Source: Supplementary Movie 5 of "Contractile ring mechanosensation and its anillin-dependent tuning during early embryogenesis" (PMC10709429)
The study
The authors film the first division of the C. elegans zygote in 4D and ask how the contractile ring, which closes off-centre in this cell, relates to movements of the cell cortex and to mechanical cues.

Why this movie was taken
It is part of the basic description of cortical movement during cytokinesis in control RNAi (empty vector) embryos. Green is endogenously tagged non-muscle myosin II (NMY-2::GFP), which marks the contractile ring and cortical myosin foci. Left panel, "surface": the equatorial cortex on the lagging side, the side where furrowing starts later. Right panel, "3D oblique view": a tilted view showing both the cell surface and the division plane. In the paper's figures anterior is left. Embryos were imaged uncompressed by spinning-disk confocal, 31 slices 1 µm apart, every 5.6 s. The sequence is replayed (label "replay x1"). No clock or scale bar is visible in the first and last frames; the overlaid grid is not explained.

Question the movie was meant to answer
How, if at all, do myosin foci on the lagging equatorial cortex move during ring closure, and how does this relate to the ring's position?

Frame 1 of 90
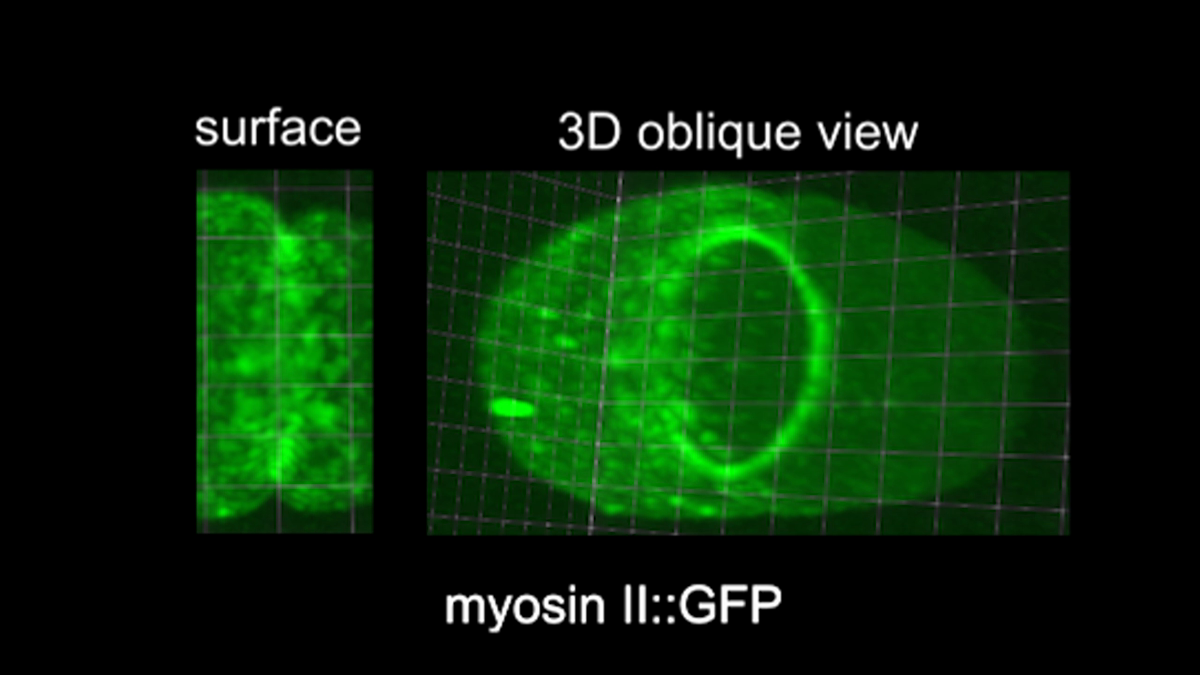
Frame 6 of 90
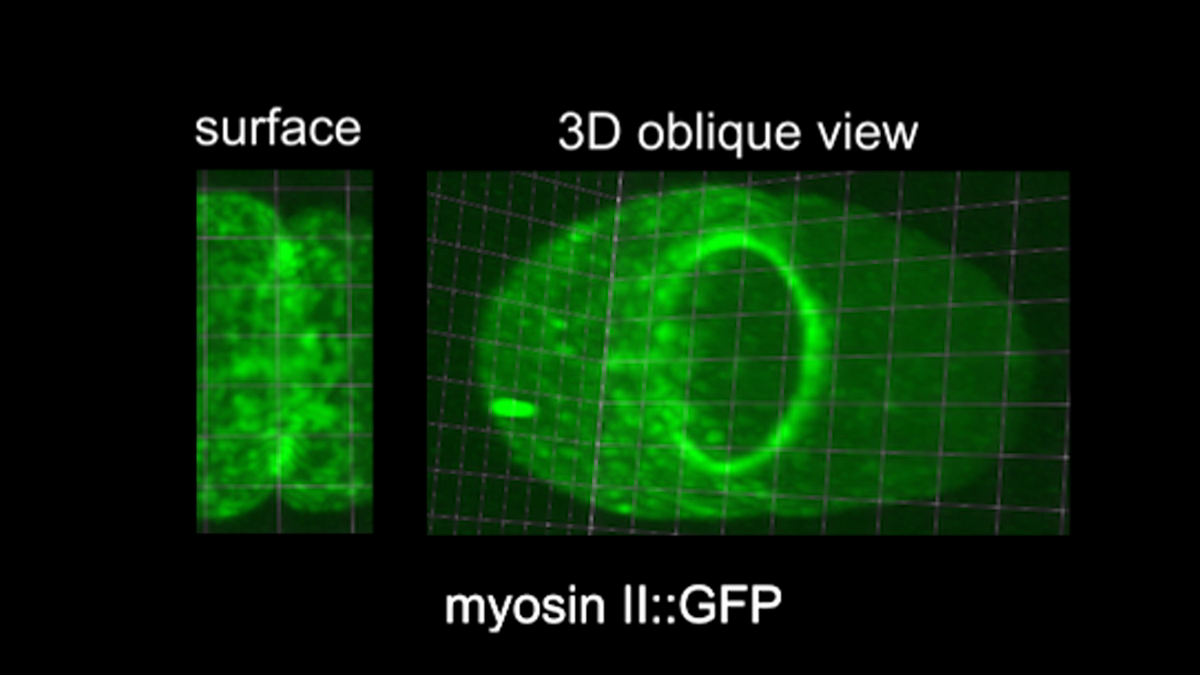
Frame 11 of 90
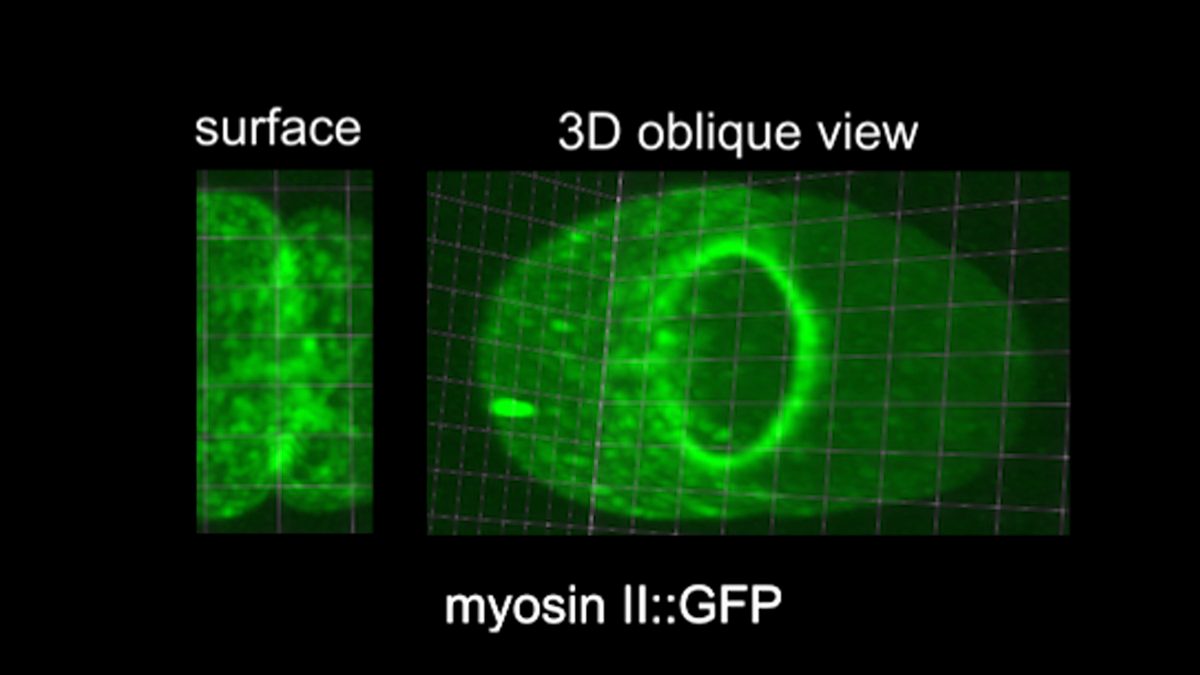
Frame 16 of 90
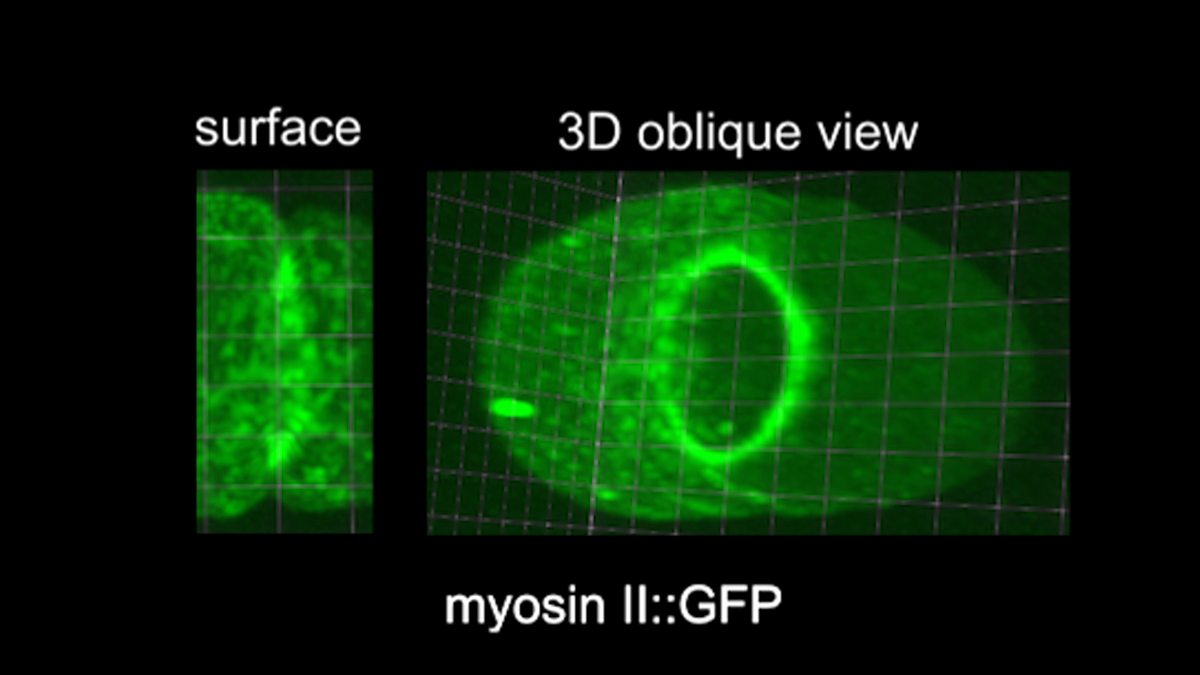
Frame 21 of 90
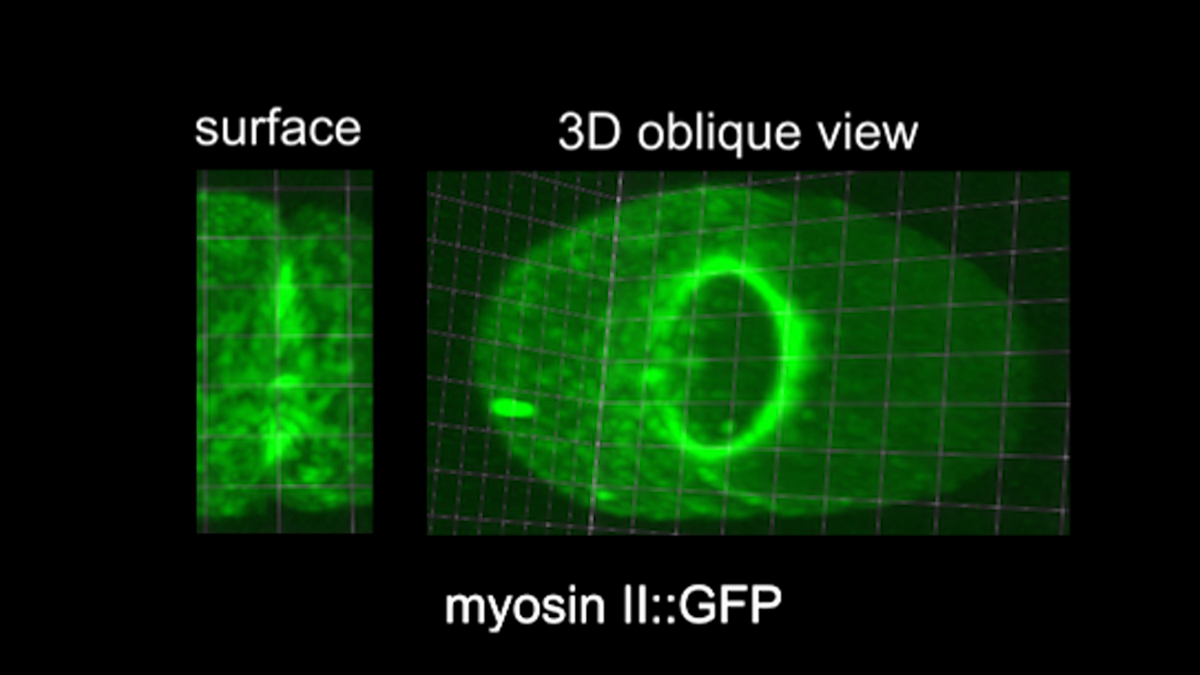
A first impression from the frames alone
Lagging cortex converges on an off-centre stagnation zone, so it is compressed along the ring rather than simply rotating. Seen: NMY-2 foci move along the furrow line away from the faster flank. Displacement falls with distance and is near zero or slightly reversed beside the slower flank, where the late bright focus sits. Established: C. elegans zygotes show both ring-directed cortical flow and chiral or rotational cortical movements in division. Inference: a uniform rotation would give equal motion everywhere, and a symmetric pull from the leading arc would place the rest point mid-way. The pattern looks like compression along the ring plus a smaller one-way component. That would make the lagging side a place where cortex is shortened along the circumference before it ingresses. The rest point could be set by ring geometry or by embryo handedness.

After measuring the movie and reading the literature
Off-centre squeezing of the late-furrowing cortex
In one dividing worm egg, surface myosin on the side that furrows last moves along the furrow towards an off-centre rest zone; the authors already report the squeezing, and in the furrow itself the offset roughly matches the ring's own late side being turned about 25 degrees from the middle of the view, while cortex beside the furrow keeps an unexplained one-way drift.

When the worm zygote divides, its contractile ring cuts in from one side first. What does the cortex on the late side do meanwhile? The first reader saw myosin foci sliding along the furrow from the faster flank and stopping near the slower one: squeezing around an off-centre rest zone plus a small one-way component.

The limit comes first: this is one embryo and five displacement steps. The other movie that shows it is the same embryo, at t = 101-129 s, and the one other usable control lagging view did not show the reversal. No perturbation could be tested.

Within this embryo the movement is real. With the grid masked and the tracker checked against imposed shifts, furrow cortex moves about 8.5 px per step near the faster flank, about 3 facing the viewer, zero near y = 435, and backwards beside the slower flank in 5 of 5 steps. That excludes simple rotation. The late bright focus does not mark the rest zone, and cortex beside the furrow slows with little or no reversal. In Movie 2 the rest point lies somewhat nearer the centre and wanders.

Why off-centre? Ring fits show the opening shifting towards a point about 25 degrees round from the view's centre line. The average furrow rest point is about 30 degrees, leaving 0.8 px per step of one-way motion. For the furrow, convergence on the ring's own lagging pole, seen obliquely, is the simplest reading. But single steps range from 22 to 44 degrees, and beside the furrow rest points lie at 49 and 71 degrees, with a one-way term in 5 of 5 steps. Viewing geometry does not explain that part. Earlier the equator moves almost uniformly the other way, with bodily drift not excluded. Residual rotational flow is possible, not shown.

The main point is already the paper's: this movie illustrates circumferential convergence and compression of the lagging cortex, drawn in Fig. 3c,d and plotted in Fig. 4f and Fig. 8b,c. Fig. 3a tracks show the off-centre pattern without comment. Khaliullin and colleagues noted early rotation and averaged it away; Singh and colleagues studied rotation under load. What remains new is a small asymmetry in one embryo. Its cause is untested; many embryos unwrapped about their own closure axis would decide it.

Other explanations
1. Simple uniform rotation. Against: gradient in all 5 columns and furrow reversal in 5 of 5 steps; the paper states uncompressed embryos do not rotate. About 0.03 alone.

2. Convergence plus a real one-way component. For: off-furrow residual positive in 5 of 5 steps; Movie 3 mostly one-way; earlier in this embryo, t = 33-67 s, near-uniform equatorial motion of about -2 to -4 px per step with the opposite sign. Against: furrow residual small or slightly negative in 3 of 5 steps; bodily drift not excluded, because outline tracking failed; Movie 3 goes the other way on screen, orientation unknown. About 0.3.

3. Projection: inward movement of the flanks seen side-on looks like sliding. For: ring top moves in 47 px and bottom 23, which alone would put a rest point near y=391 (inference). Against: columns beside the furrow move as fast, and the part facing the viewer (y about 350) moves 3-6 px per step. A contributor; about 0.07 as main cause.

4. Handedness sets the rest point: untested.

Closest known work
PMC10709429 (source, opened): same embryo and same compression along the ring, quantified across embryos; differs in not discussing the off-centre rest zone.

PMC6063732 (Khaliullin 2018, passages opened): flow map referenced to the initial ingression axis in 93 embryos; compression perpendicular to the ring; 50-60 s of rotational flow that fades soon after cytokinesis starts, removed by averaging right and left halves, which would erase a one-way residual.

PMC6803361 (Singh 2019, passages opened): rotational flow under load, needing chirality regulators; asymmetric furrowing increases with load. Embryos are loaded and the passages read describe no off-centre convergence zone.

Left as new after these: only the off-centre position and off-furrow one-way residual, in 1 embryo.

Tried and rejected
Treating frames 1-26 as independent: six distinct. Movie 2 as a replicate: same embryo. Outline tracking in Movie 2 to exclude bodily drift: edges jumped between structures, unusable. PIV on Movie 3 under its arrows: noisy, did not show the reversal, hint only. Placing the rest zone at the late bright focus: they do not coincide. Comparing strain with Fig. 8c: different window, averaging and projection, not compared.

